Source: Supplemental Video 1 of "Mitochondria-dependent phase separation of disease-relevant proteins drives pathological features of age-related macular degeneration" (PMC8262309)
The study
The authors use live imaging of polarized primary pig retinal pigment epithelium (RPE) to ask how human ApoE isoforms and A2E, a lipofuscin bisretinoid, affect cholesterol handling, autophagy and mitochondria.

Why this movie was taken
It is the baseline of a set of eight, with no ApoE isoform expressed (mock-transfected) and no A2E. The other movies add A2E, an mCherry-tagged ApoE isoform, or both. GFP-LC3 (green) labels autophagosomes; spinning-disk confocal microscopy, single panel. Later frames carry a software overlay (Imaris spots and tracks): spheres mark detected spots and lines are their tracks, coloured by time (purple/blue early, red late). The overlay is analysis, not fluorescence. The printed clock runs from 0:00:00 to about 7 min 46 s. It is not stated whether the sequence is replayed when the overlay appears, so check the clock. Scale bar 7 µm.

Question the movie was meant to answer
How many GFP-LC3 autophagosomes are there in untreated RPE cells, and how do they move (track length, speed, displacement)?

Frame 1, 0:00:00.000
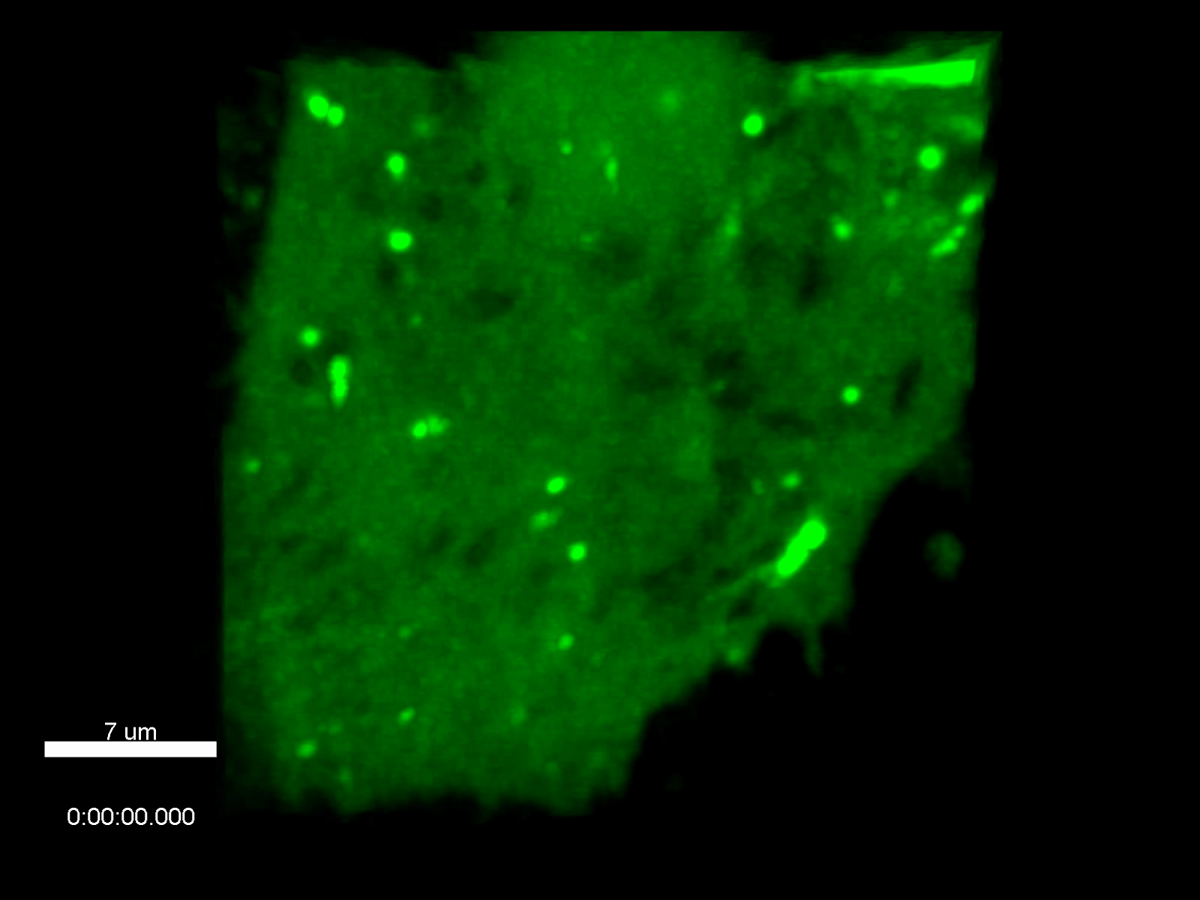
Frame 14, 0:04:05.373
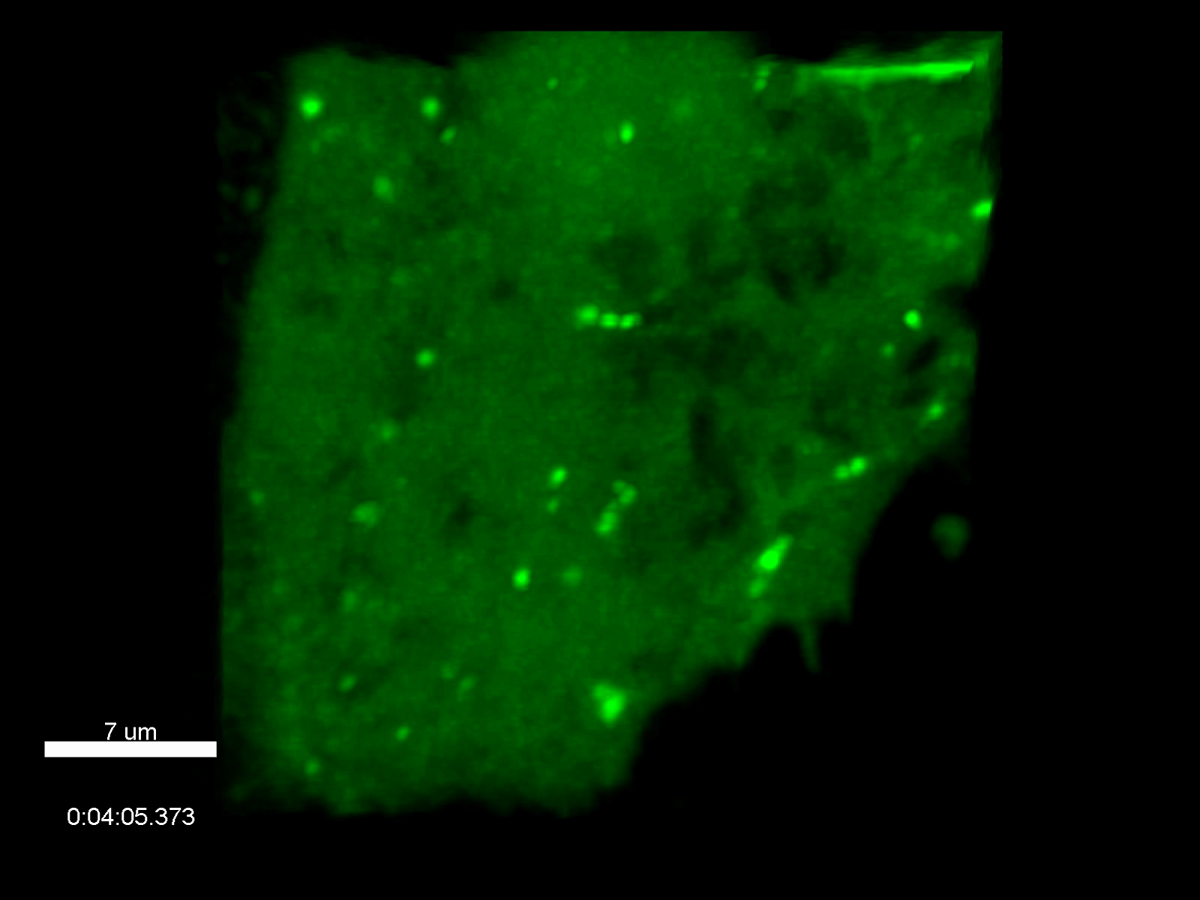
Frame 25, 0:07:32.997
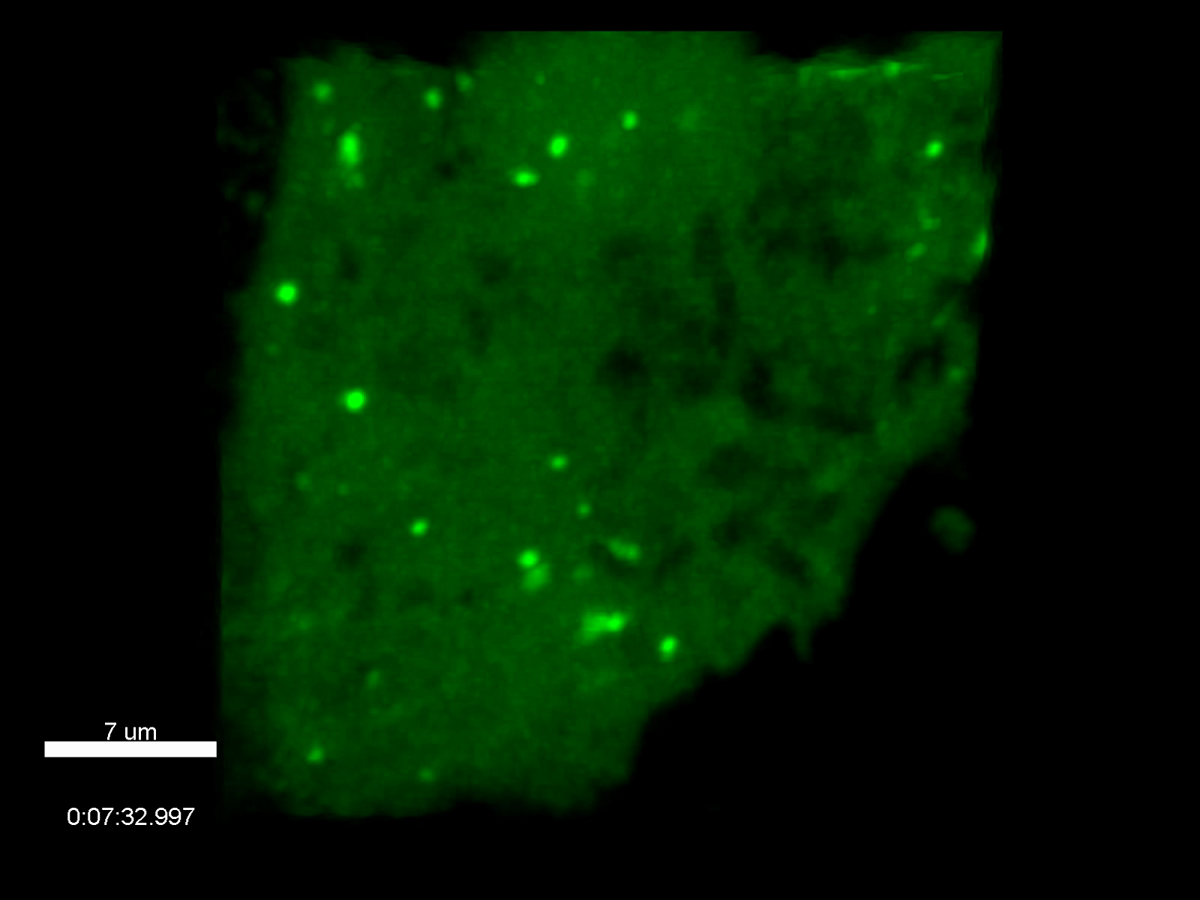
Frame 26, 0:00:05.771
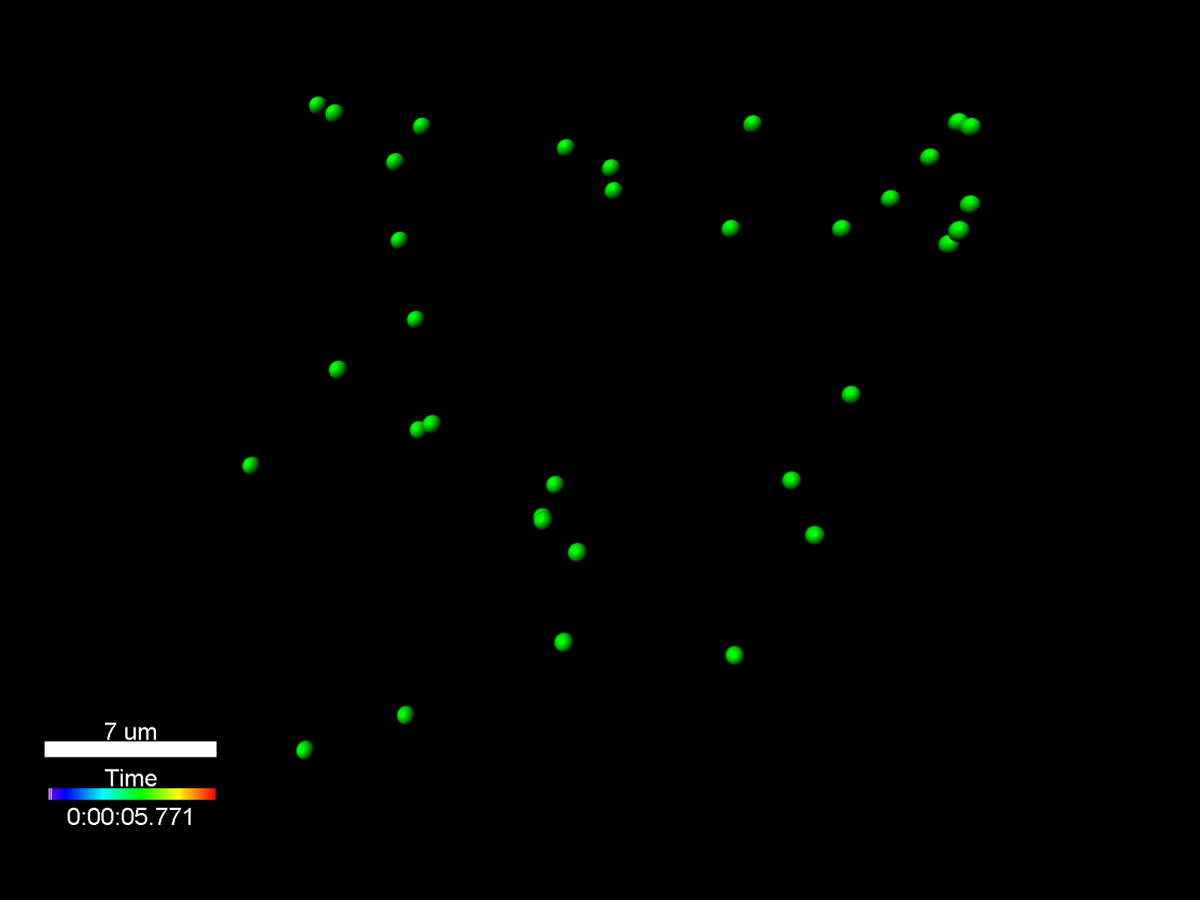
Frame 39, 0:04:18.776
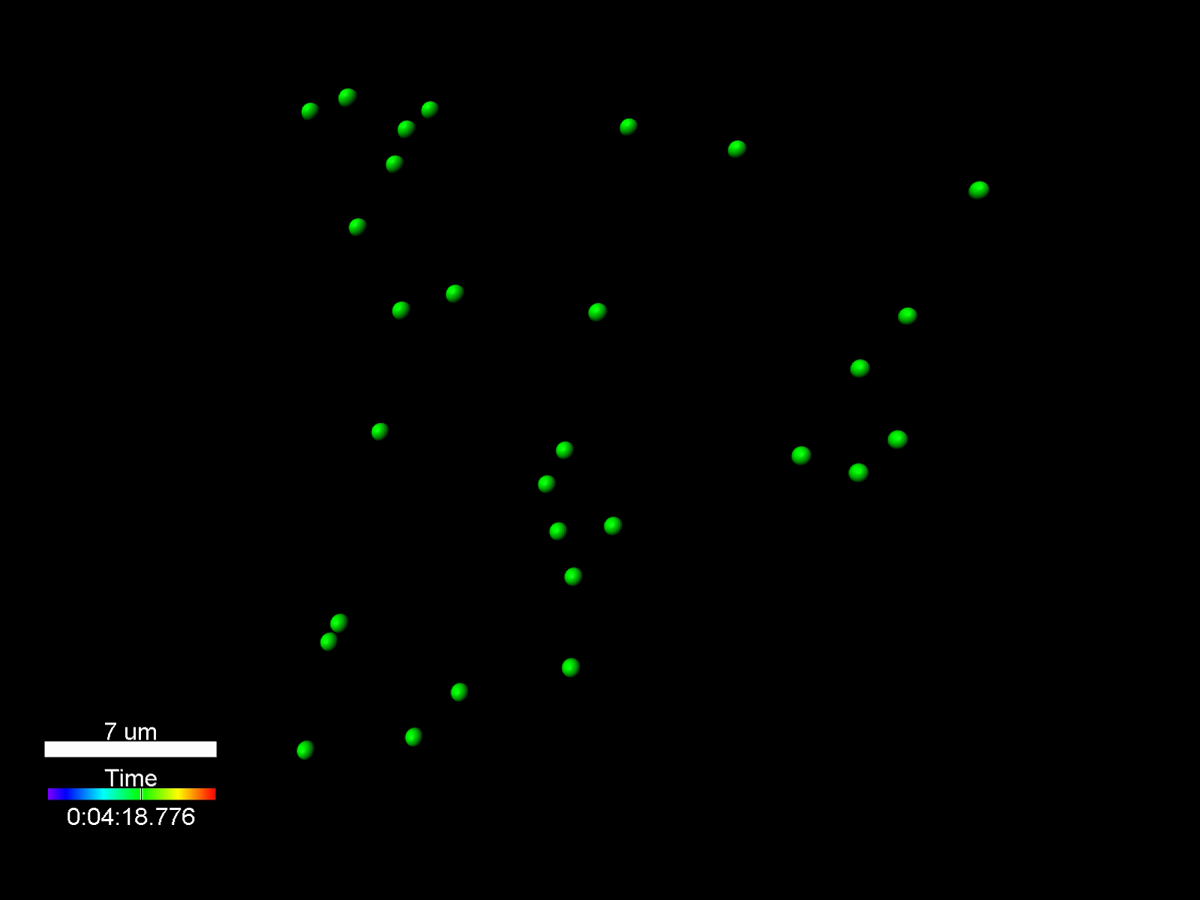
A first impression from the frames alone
Beaded LC3 chains recur at separate sites, and one is bent and broken, which a single straight run does not predict. Seen: regular bead rows appear for about one time point at several places. The rows at 4:05 and 5:02 are nearly straight, about 2.5-3 µm long, with beads roughly 0.6-0.9 µm apart. The 5:02 row has a large bright end and dimmer, smaller beads. The 2:31 event is hooked and split into two clumps. Inference: one vesicle moving while z-planes are collected would leave evenly spaced copies that dim as it leaves its best plane, which suits the straight rows. The bent chain needs a turn or track switch within one stack, several vesicles together, or a brief LC3-positive tubule breaking into beads. If the rows are motion copies, they record speeds that the roughly 9.5 s tracking misses.

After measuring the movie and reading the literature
Bead rows are probably one vesicle imaged repeatedly
Rows of autophagosome "beads" really do flash up in single frames (four in this movie, two clear ones in another), and the likeliest but untested reason is that one fast vesicle was photographed several times while the microscope built up a single frame.

What could not be tested comes first. The published movie is a rendered view, so no one can check here whether beads lie in successive z-planes, and the LC3 Methods never say that stacks were taken. The cause below is inferred.

What is seen: in this movie of untreated pig RPE cells, all 4 of the 4 named rows of GFP-LC3 beads are real and each lasts one displayed frame. At 1:15 eight beads are resolved, six gaps being 0.39-0.48 µm; at 4:05 three beads lie 0.75-0.88 µm apart; at 5:02 a saturated blob tails into dimmer, unevenly spaced beads with a side branch; at 2:31 a hook with 0.5 µm gaps lies beside a separate pair. The overlay pass repeats the same images, so displayed sampling is 18.875 s, not 9.5 s. Among 4 other movies, 1 (S5) has clear rows, 2 have weak ones and 1 none I recognised.

The likeliest reading is an imaging one: a vesicle runs along a track while several exposures are merged into one frame. I give 70% for the straight rows and 50% for the bent and branched ones. Spacing is near-regular in 4 of 7 measured rows and differs between rows; local LC3 signal rises and falls in 6 of 7. In 2 of 5 rows followed, a vesicle sits near the bright end in an adjacent frame. The sister ApoE imaging was done as rapid Z-stacks.

Evidence against is real. Three of 7 rows are irregular, 1 of 7 shows no signal fall, and 3 of 5 have no clearly matching vesicle. An automatic comparison of beaded and smooth objects found no difference in persistence (p = 0.28), though it missed the hand-seen rows. Dip depth does not separate one S5 row from S7 rods. A brief group of vesicles also explains the signal rise and is the main rival, especially at 2:31 and 5:02. A beading tubule is less likely: a rod followed in S7 lasts at least six frames, and the tubulation paper I opened, PMC6697732, studies tubules at 8 h of starvation, against 2 h here.

Figure 2 and Supplementary Figure S2 plot counts, track length, speed and displacement, not bead rows. Overlay spheres fall on parts of three of the four rows, so a single run could be counted more than once; the bias was not measured. The bend alone does not refute copying, since a vesicle can turn. The raw planes would decide. No new biology is claimed.

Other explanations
1. Several vesicles moving together or clustering briefly: about 17% for straight rows, 35-40% for f9 and f17. For: f9 and f17 are not single lines, and separate vesicles are nearby in f7, f8 and f10; it also explains the signal rise. Against: six near-equal gaps and near-equal brightness at f5.
2. Brief LC3-positive tubule beading or breaking: about 8%. For: smooth LC3 rods exist in S7, some with two peaks. Against: one S7 rod followed lasts at least 6 frames (f4-f9) while the main rows last one; local signal is not conserved in 6 of 7; cells were starved only 2 h, whereas the opened tubulation paper looks at reformation tubules at 8 h. Sampling at 18.9 s could miss the intermediate.
3. Averaged exposures in one plane: about 5%; also a motion copy. Weak evidence against: f14 beads (144-158) are as bright as isolated spots (97-171, several saturated), whereas averaging would dim each copy.
4. Video or overlay glitch: practically excluded, as the rows are also in the separately rendered pass.

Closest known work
Opened: PMC6697732 (WHAMM, autolysosome tubulation; passages). Same: GFP-LC3 and starvation; describes tubules from autolysosomes that are cut into small compartments. Differs: NRK cells, LAMP1-marked tubules scored at 8 h of starvation, attached to a visible autolysosome; nothing in the passages read describes one-frame bead rows. Opened: PMC8262309 (source), same movies, no bead rows described.
Not opened, search results only: PMC4585463 (autolysosomal tubulation) and PMC8732932 (autophagosome transport); PMC13622644 (sequential z-stacks susceptible to movement, worms). Two methods-paper ids tried from memory were not in the open collection.
Motion copies in sequential stacks are general imaging knowledge; my searches found no paper showing it for LC3. What is left as new is only the description of these rows, not a biological result.

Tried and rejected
- Peak finding in two-dimensional boxes gave off-ridge points; replaced by path profiles.
- Global beaded-versus-smooth persistence test: no difference, p = 0.28. It also missed the hand-seen main rows, so it neither supports nor refutes.
- Dip depth between beads as a discriminator from S7 rods: failed.
- Extra time points from the overlay pass: none, same images.
- Signal budget for S2 f9: 30/78/80, no fall.
- Speed from bead spacing: not possible without plane timing; 50 ms between planes would imply 8-18 µm/s, faster than usual motors, so plane intervals must be longer if copying is right (inference).
- Automatic detections in S3 were mostly persistent contacts between vesicles by eye and persistence.

